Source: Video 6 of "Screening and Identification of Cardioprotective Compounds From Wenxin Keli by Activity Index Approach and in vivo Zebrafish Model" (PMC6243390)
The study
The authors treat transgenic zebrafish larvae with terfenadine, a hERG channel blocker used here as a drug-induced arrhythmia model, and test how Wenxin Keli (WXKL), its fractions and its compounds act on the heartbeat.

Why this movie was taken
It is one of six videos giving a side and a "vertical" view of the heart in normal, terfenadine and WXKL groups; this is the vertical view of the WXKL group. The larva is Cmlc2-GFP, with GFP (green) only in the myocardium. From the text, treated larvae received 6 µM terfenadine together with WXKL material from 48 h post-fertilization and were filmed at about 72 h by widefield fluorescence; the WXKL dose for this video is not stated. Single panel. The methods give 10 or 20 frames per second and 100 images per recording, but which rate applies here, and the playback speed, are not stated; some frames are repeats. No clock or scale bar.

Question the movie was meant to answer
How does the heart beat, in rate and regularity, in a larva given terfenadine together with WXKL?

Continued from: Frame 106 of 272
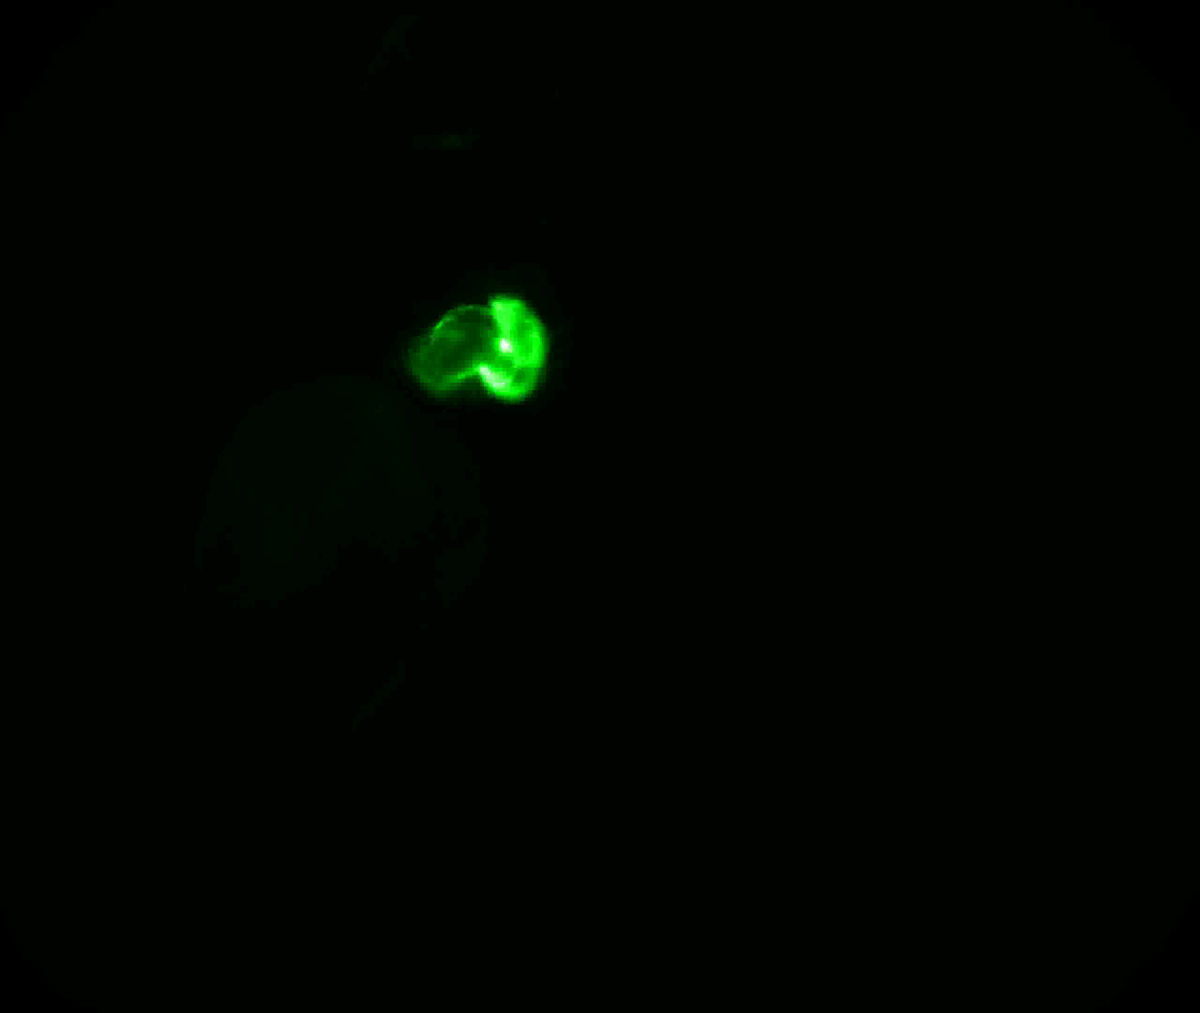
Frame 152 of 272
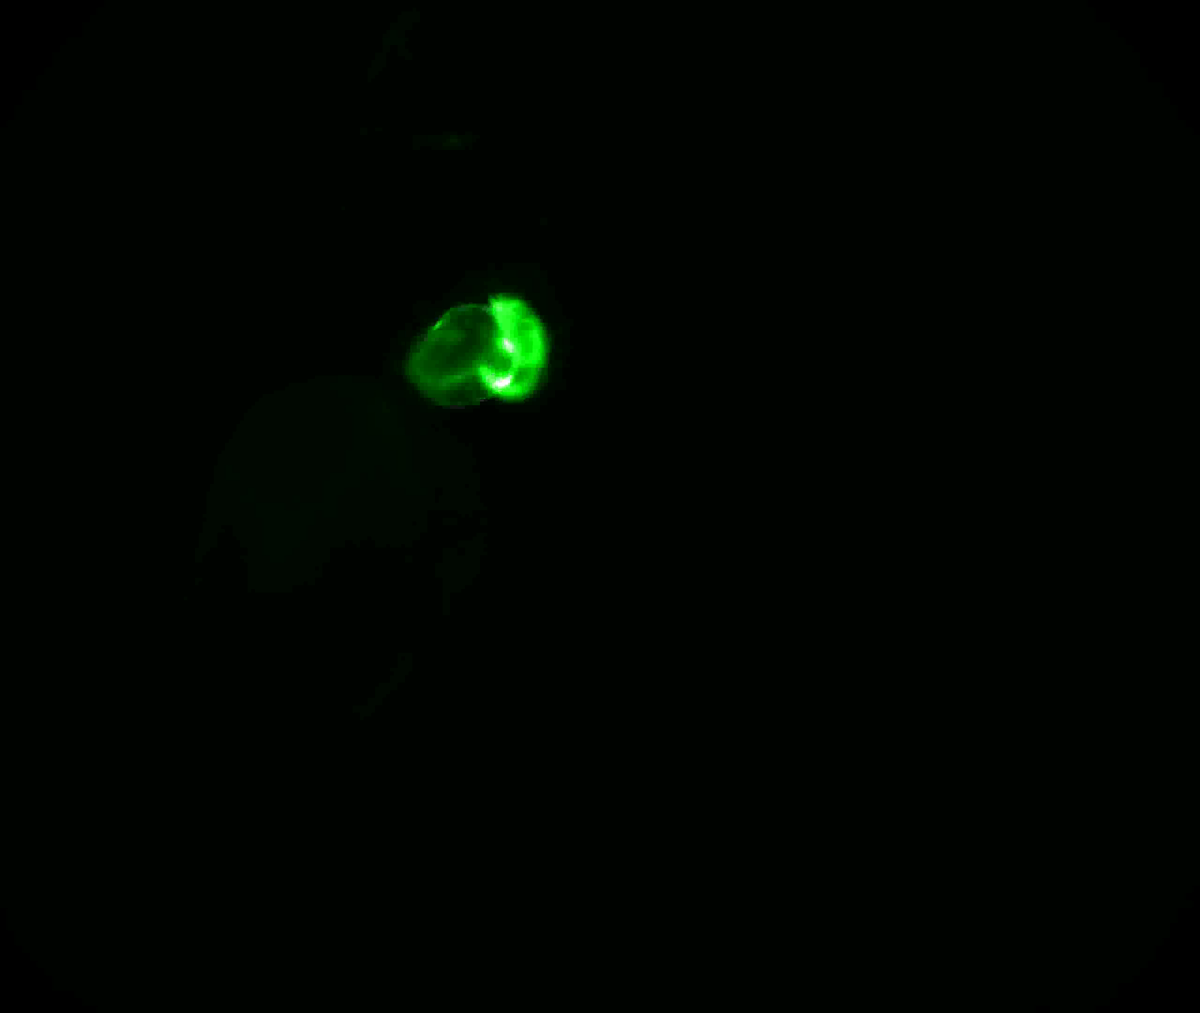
The heart is still working through the same alternation many beats later, with no visible loss of atrial stretch or shortening. In the latest beat the folded canal-side wall first unfolds as blood enters. The atrium then rounds out to much the same full outline as before and stays there until contraction starts. The current view shows that onset doubled, with the relaxed rim and the inward-folded wall superimposed, probably within one exposure, so it is not a weak or split beat.

The ventricle again ejects after every second atrial contraction: after the one near frame 106 and the one near 130, but not after those near 118 and 141. In the latest beat it expands as the atrium relaxes and remains full through the whole atrial pause. The deep recess between the two canal masses opens at the same time, so here it accompanies ventricular filling, not shortening. The lower canal mass is probably displaced outward as the ventricle swells.

The atrial pacemaker thus keeps a steady rhythm that the ventricle follows at half the rate. That is the pattern expected when ventricular recovery outlasts one atrial interval, although the recovery itself is not measured.

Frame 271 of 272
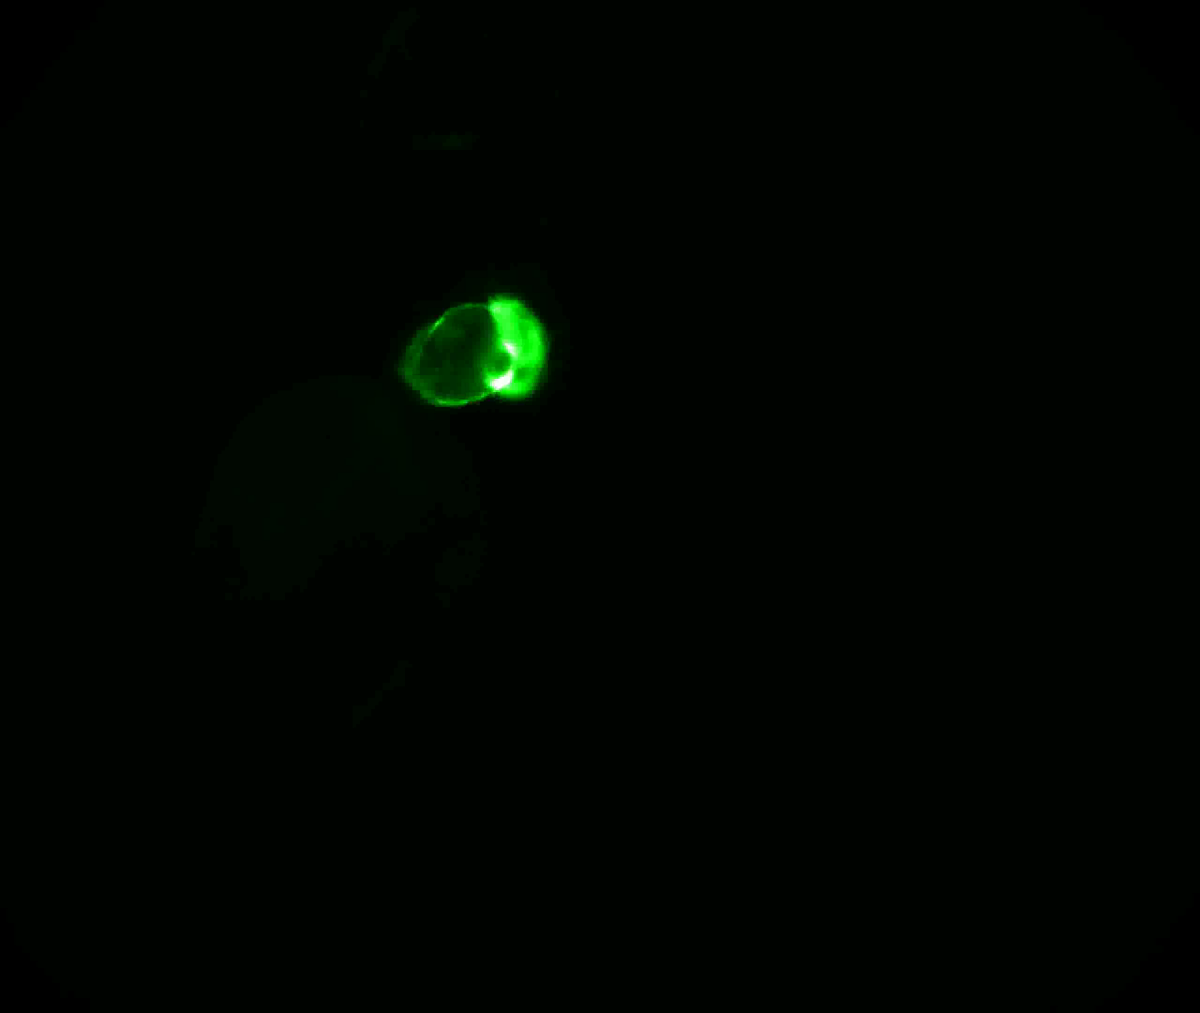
The heart ends the recording with both chambers relaxed and full, on one of the beats its ventricle does not answer. In this last beat the folded canal-side wall springs outward almost at once, then the atrium rounds up only slightly more and holds. The ventricle enlarges over the same steps instead of ejecting, and the recess between the two canal masses opens. The swing of the canal muscle therefore accompanies atrial filling and ventricular expansion, and ventricular shortening cannot be pulling it here.

The alternation has continued throughout. Of nine atrial contractions since the last view, the ventricle ejects after those near frames 177, 202, 225 and 249 and expands without ejecting after those near 166, 189, 213, 238 and 261. It never visibly ejects twice in succession.

The dim band outside the far atrial wall persists while the chamber is nearly still, so there it is more likely myocardium at another depth than motion within an exposure.

The atrium keeps its stretch, shortening and steady rhythm to the end, but the ventricle beats at half that rate, as in 2:1 block. In this larva WXKL did not restore one-to-one beating; whether it softened the effect of terfenadine cannot be read from this heart alone.

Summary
At each beat, excitation normally crosses the thin atrium, is delayed at the atrioventricular canal and then activates the ventricle. Here myocardial GFP shows the atrium beating steadily while the ventricle answers only every second time. The atrium is contracted at frame 1, full by frame 7, contracting at frame 9 and already refilling at frame 12. The ventricle expands after the first of these atrial contractions, stays full through the atrial pause, and ejects only after the second, its outline shrinking by about 6% at frame 12. It then stays small until the next atrial contraction, which it does not answer.

This two-beat pattern repeats to the end. There are 23 atrial contractions, about 11.8 displayed frames apart, and 11 ventricular ejections, each after alternate atrial contractions. Canal muscle swings toward the ventricle at every atrial filling, so it reports atrial rather than ventricular beating. Atrial shape at comparable phases is similar early and late, with no visible failure or progressive dilation.

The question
Partly answered. The atrial rhythm is nearly regular and drops no beat. The 272 frames hold about 100 separate images, each shown two or three times. Atrial contractions recur every 4.34 images, and the uneven displayed intervals come mostly from this coarse sampling; estimated intervals range from 4.2 to 4.6 images, so a few percent of true variation cannot be excluded.

The ventricle beats at half the atrial rate. At 10 images per second the atrium would beat about 138 times per minute and the ventricle about 69; at 20 images per second both would double. Ten is likelier: on that scale the study's two normal hearts beat about 155 and 169 times per minute, close to a published 171 at 72 h [PMC13262856].

The normal heart in the same view beats one-to-one. In the terfenadine side view the ventricle contracts about once per three atrial beats, and in the terfenadine vertical view atrial beats are slower and uneven and ventricular contraction is hard to detect. The other WXKL heart beats one-to-one but slowly, about 79 per minute at 10 images per second. These few hearts fit partial protection by WXKL, but one larva per view cannot establish it, and this larva still has a block-like rhythm. GFP shows motion, so a ventricular excitation with no visible contraction is not excluded.

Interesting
First, the ventricle follows alternate atrial beats. hERG block, including by terfenadine, causes 2:1 block in other zebrafish work by prolonging the ventricular action potential [PMC7844309]. Conduction failing in the canal, or an extreme alternation of contractile strength, could look similar. I am confident of the motion, less so of the cause. Optical mapping of voltage and calcium in both chambers would separate these.

Second, after ejecting, the ventricle stays small for almost a whole atrial cycle, its outline still shrinking slightly, and enlarges only with the next atrial contraction. It may remain contracted because repolarisation is slow, or it may have relaxed but need an atrial beat to fill it. Confidence is moderate for the motion and low for the cause. Calcium imaging with labelled red cells would show whether it relaxes before it fills.

Third, the atrium fills in two stages, springing outward and then creeping, and its canal-side wall reaches farther out when the ventricle is full. The creep could reflect a compliance limit or falling venous pressure, and the farther reach could come from the swollen ventricle displacing the canal. I am fairly confident of the motion, not the cause. Fast volumetric imaging of both chambers could separate true atrial volume from displacement.

